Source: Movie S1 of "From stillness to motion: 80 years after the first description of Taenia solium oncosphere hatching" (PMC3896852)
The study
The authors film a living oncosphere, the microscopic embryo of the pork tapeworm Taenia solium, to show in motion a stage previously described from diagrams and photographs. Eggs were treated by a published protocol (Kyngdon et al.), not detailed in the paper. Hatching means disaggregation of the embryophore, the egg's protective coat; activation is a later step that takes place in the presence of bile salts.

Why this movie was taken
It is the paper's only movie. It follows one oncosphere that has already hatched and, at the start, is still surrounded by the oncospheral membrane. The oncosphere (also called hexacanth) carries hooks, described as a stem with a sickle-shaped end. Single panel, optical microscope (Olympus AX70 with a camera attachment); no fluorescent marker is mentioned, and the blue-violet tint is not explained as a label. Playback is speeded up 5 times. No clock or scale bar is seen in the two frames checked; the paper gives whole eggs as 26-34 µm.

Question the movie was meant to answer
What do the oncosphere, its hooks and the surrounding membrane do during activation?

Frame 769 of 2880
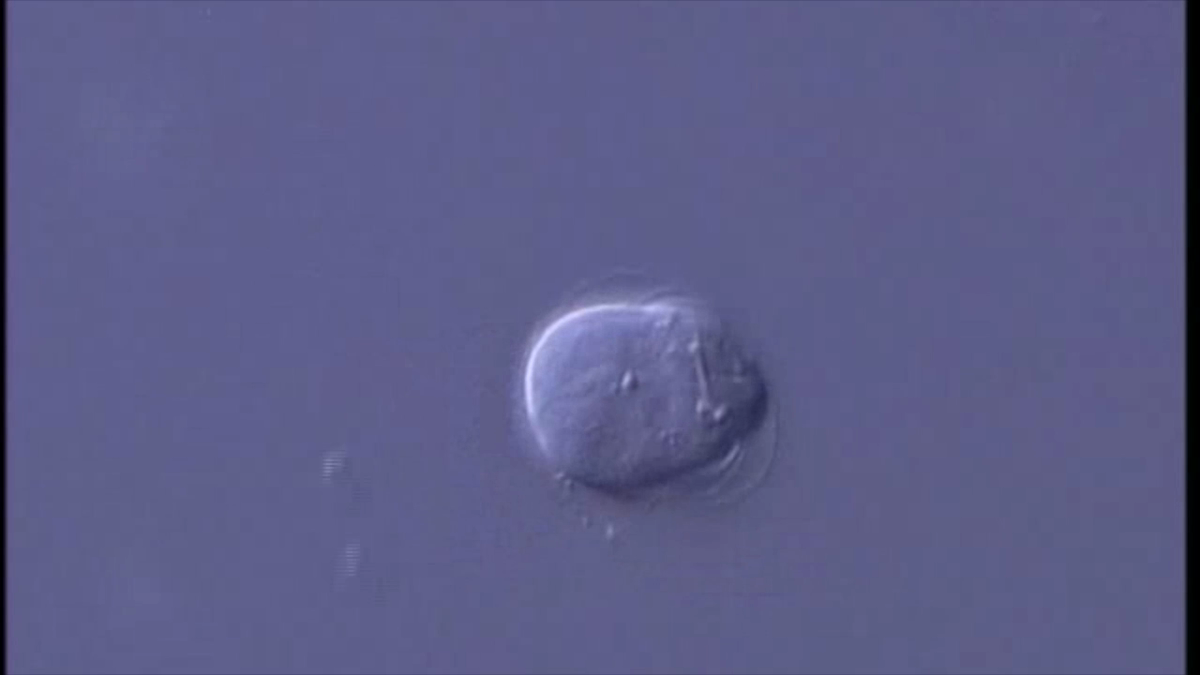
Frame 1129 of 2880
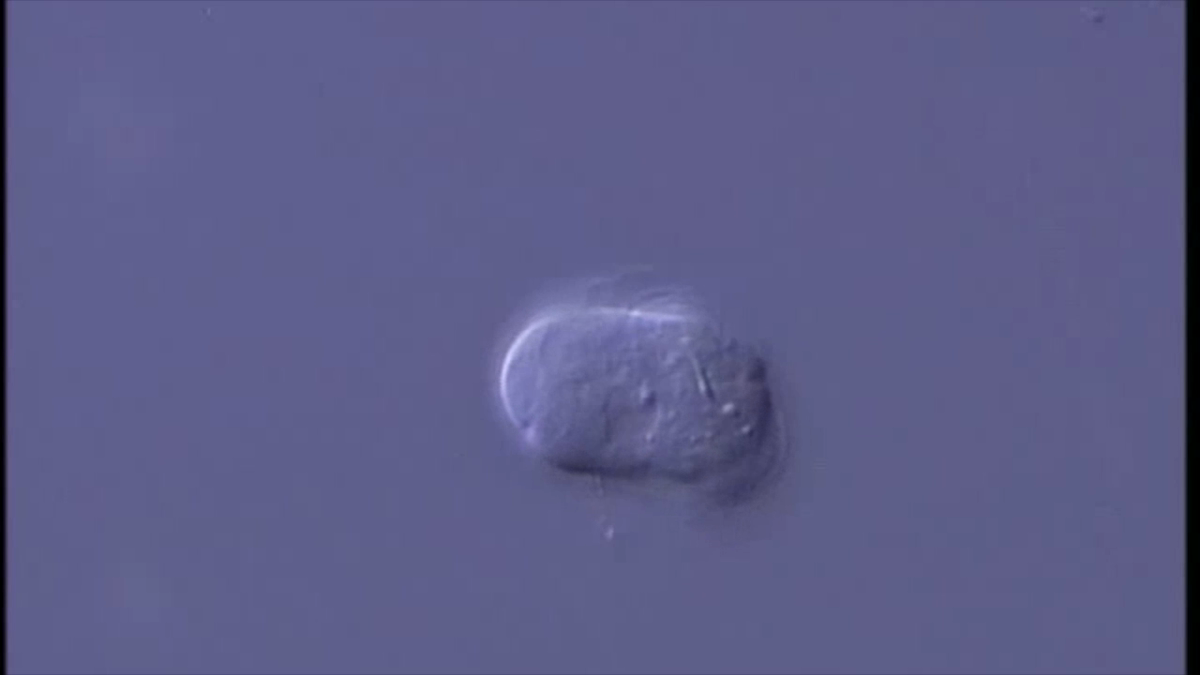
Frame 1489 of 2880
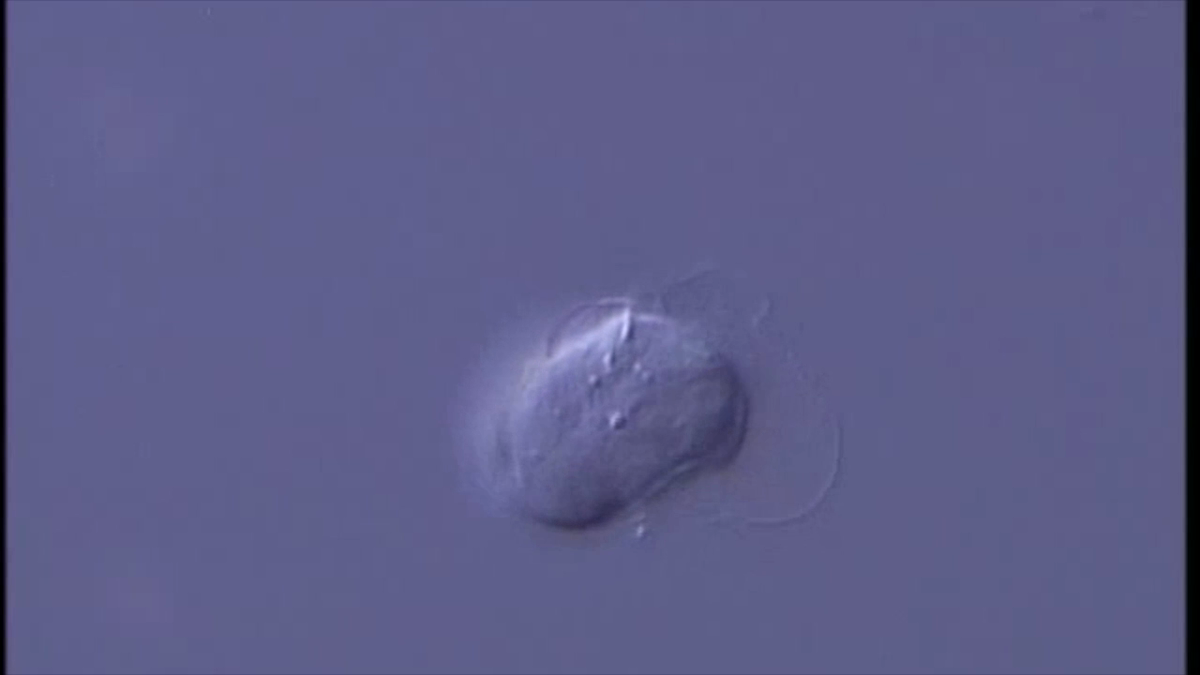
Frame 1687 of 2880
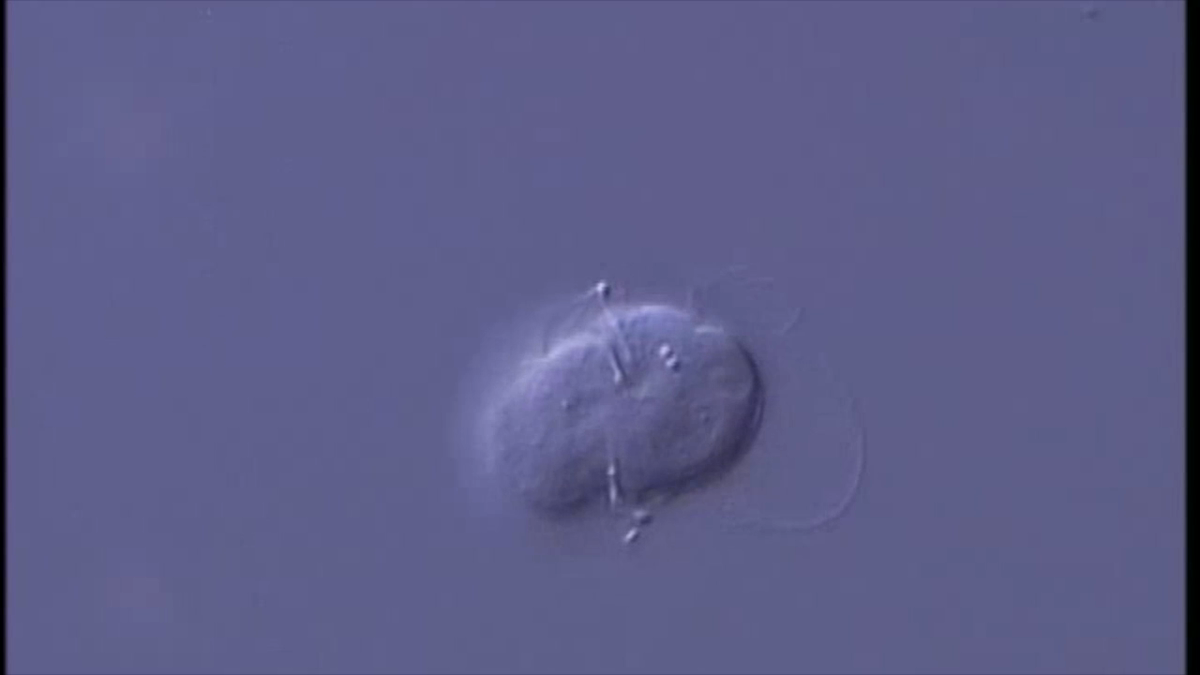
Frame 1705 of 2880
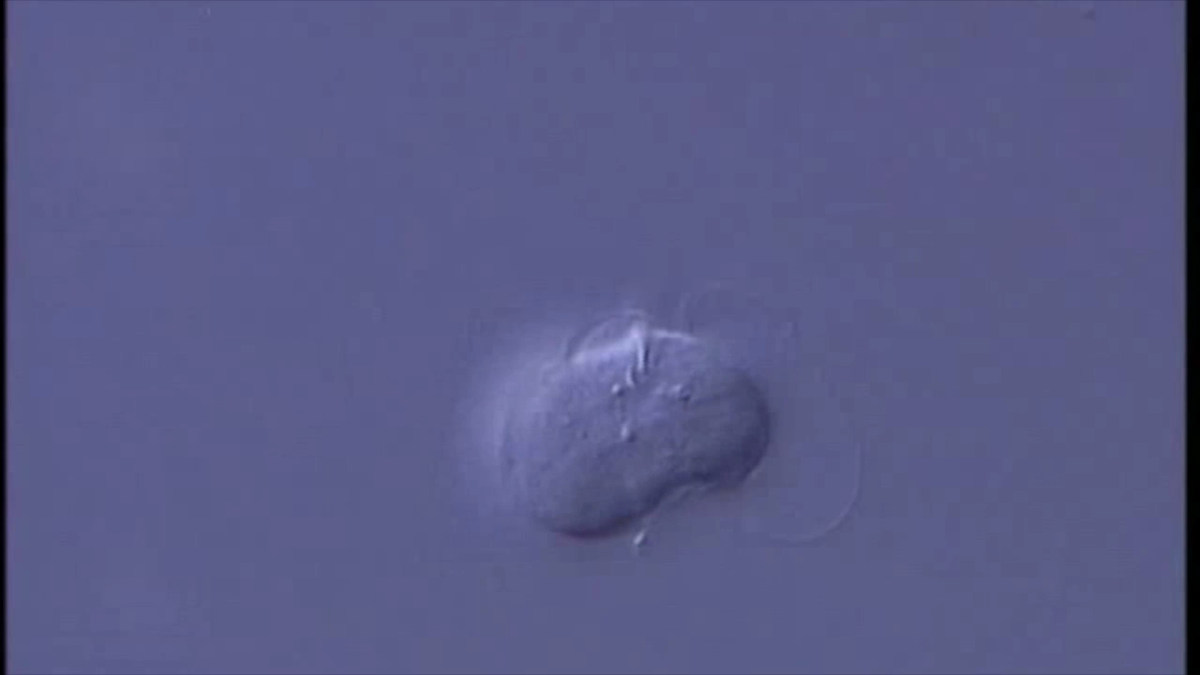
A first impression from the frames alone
The membrane stands off after a swelling squeeze and before the first clear rhythmic hook strokes. Seen: the hook-bearing lobe presses the membrane's fine lines together at 1068-1150. By 1232 a wide arc stands off that end, and it moves farther out by 1396-1489. Clear hook protraction appears only around 1489-1561. Established: hooks are usually credited with shedding this membrane in T. solium. Inference: stored folds may unfold after the body stretches or weakens the membrane, or fluid may enter, so that body squeezing loosens the envelope before the hooks work on it. Earlier strokes could have been missed out of focus or in the time lost at the dissolve near 769.

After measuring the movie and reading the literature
Tapeworm embryo's membrane cap moves off the body
In the one filmed tapeworm embryo, the surrounding membrane does move away from one end after the body lengthens, but it was already partly loose much earlier and a hook came into view just before the large gap opened, so the movie cannot show that squeezing frees the membrane before the hooks act.

The tests that would settle cause - larvae without bile salts, paralysed larvae, three-dimensional imaging - cannot be run: there is one movie of one larva. All statements below are 1 of 1.

A hatched tapeworm embryo has still to leave a thin oncospheral membrane. The first reader proposed that a swelling squeeze loosens it before the hooks begin clear work.

The late stand-off is real. Membrane lines lie against the right lobe at about 1020-1166. From 1186 an arc stands clear, and the gap on one ray grows from the 0.5 px measuring floor to 21 px at 1186-1206, 68 px at 1441-1485 and 88 px at 1501-1600. One of three rays is not monotonic. Debris below the body shifts about 20 px while the arc moves about 80 px, so drift does not explain it.

The proposed order is not established. First, the membrane already stood off from about 361 to 1001, before the squeeze; contact at 1020-1181 is the embryo refilling a loose space. Second, the 'swelling' is mainly lengthening: length 298 to 335 px, height 281 to 260 px, projected area up 5%. Third, a long hook stem reaches the upper outline at 1171-1181, and the right-hand gap is first seen at 1181-1186. Only strokes passing the outline begin at about 1489-1561. This does not make the hook the cause: focus changes between 1166 and 1171, and a stem near the outline at 451-756, or visible at 1046-1131, brought no widening.

Best explanation, about 55%: an already loose cap is left behind as the embryo bends and contracts, with an uncertain hook contribution. Circle fits show the arc's centre moving right without clear growth in radius (74 px at 841; 74-91 px later), which leans against inflation. Those fits are weak: three other early fits read 89-101 px and one failed. Arc and body edge also move partly together (correlation 0.49). Weakening by the medium is a serious rival or partner, since another paper credits intestinal fluid with dissolving the membrane. Which layer forms the arc is unsettled.

The source paper already shows most of this. Figure 1B has the membrane detached above and below; the text puts hook scratching at about one minute and describes escape by contraction and expansion, with the membrane left at the right. What remains is a measured gap, its brief closing and an earlier hook appearance: a modest correction, not a new mechanism.

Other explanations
1. Body squeezing alone frees the membrane before hooks act (first reader). For: lengthening precedes the wide gap; strokes beyond the outline come later; a hook stem was present earlier without widening. Against: a gap existed before the squeeze, and a hook stem is extended in view just before onset. About 15%.
2. Medium weakens or digests the membrane, and movement only displaces it. For: early stand-off persists with little hook movement at 501-756; a T. solium/T. saginata paper says intestinal fluid dissolves the membrane. Against: the arc persists as a distinct line to the end. Untested: no no-bile or paralysed control. About 20% as main cause; can act with the best explanation.
3. Fluid entry inflating the envelope. For: smooth rounded arc moving outward. Against: no clear rise in fitted radius, weak fits. About 5%.
4. Focus change, drift or flow from the passing object. For: focus changes at 1166-1171. Against: arc displacement far exceeds debris shift, the gap lasts to the end, and onset precedes the object at 1206-1216. About 5%.
5. Identity question, not exclusive of the others: the arc may be one layer and lines staying by the body another, or the hook region membrane known from Echinococcus multilocularis. For: several lines at 771-1166 and a thin line close to the body at 1291 and 1416-1446. Against: DIC edges and folds also give doubled lines. Cannot be decided.

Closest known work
Nearest: PMC3896852 (opened in full), the source: same detachment, hook scratching and escape by contraction. Left as new: only a measured gap, its brief closing, and an earlier hook appearance, in one larva. PMC6435196 (opened, passages): says intestinal fluid dissolves the oncospheral membrane of T. solium/T. saginata; credits fluid, no live sequence. PMC3024966 (opened, passages): active rhythmic movements as the sign of T. solium activation; no membrane sequence. PMC5040746 and PMC5846836 (opened, passages): hook region membrane capping the hooks in E. multilocularis by electron microscopy; not live. PMC6061043 (opened, passages): hook and body movements during activation and hatching as coordinated activity; no order of release. PMC5486576 (opened, passages): envelope origin; no release dynamics. Yoshino 1933 and Lethbridge's papers may be closer but were not read.

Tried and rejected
Automatic gap on three rays: usable after 1186 on 10 and 20 degrees, in part earlier; jumps to compression noise in many frames before 1000, and 30 degrees is not monotonic. Body mask area as swelling: includes halo and later membrane, so only the 771-1165 comparison is used. First debris tracker hit its window edge, redone. Arc-edge correlation 0.49: points to partly shared motion but contains misfits. Rod detector catches many body edges; hook entries checked by eye; first version gave no output. Inflation by circle fits: no clear rise, fits weak, one failed. Passing object as cause of onset: arrives later. Hook as cause of onset: not claimed, since earlier stems had no effect and focus changed.

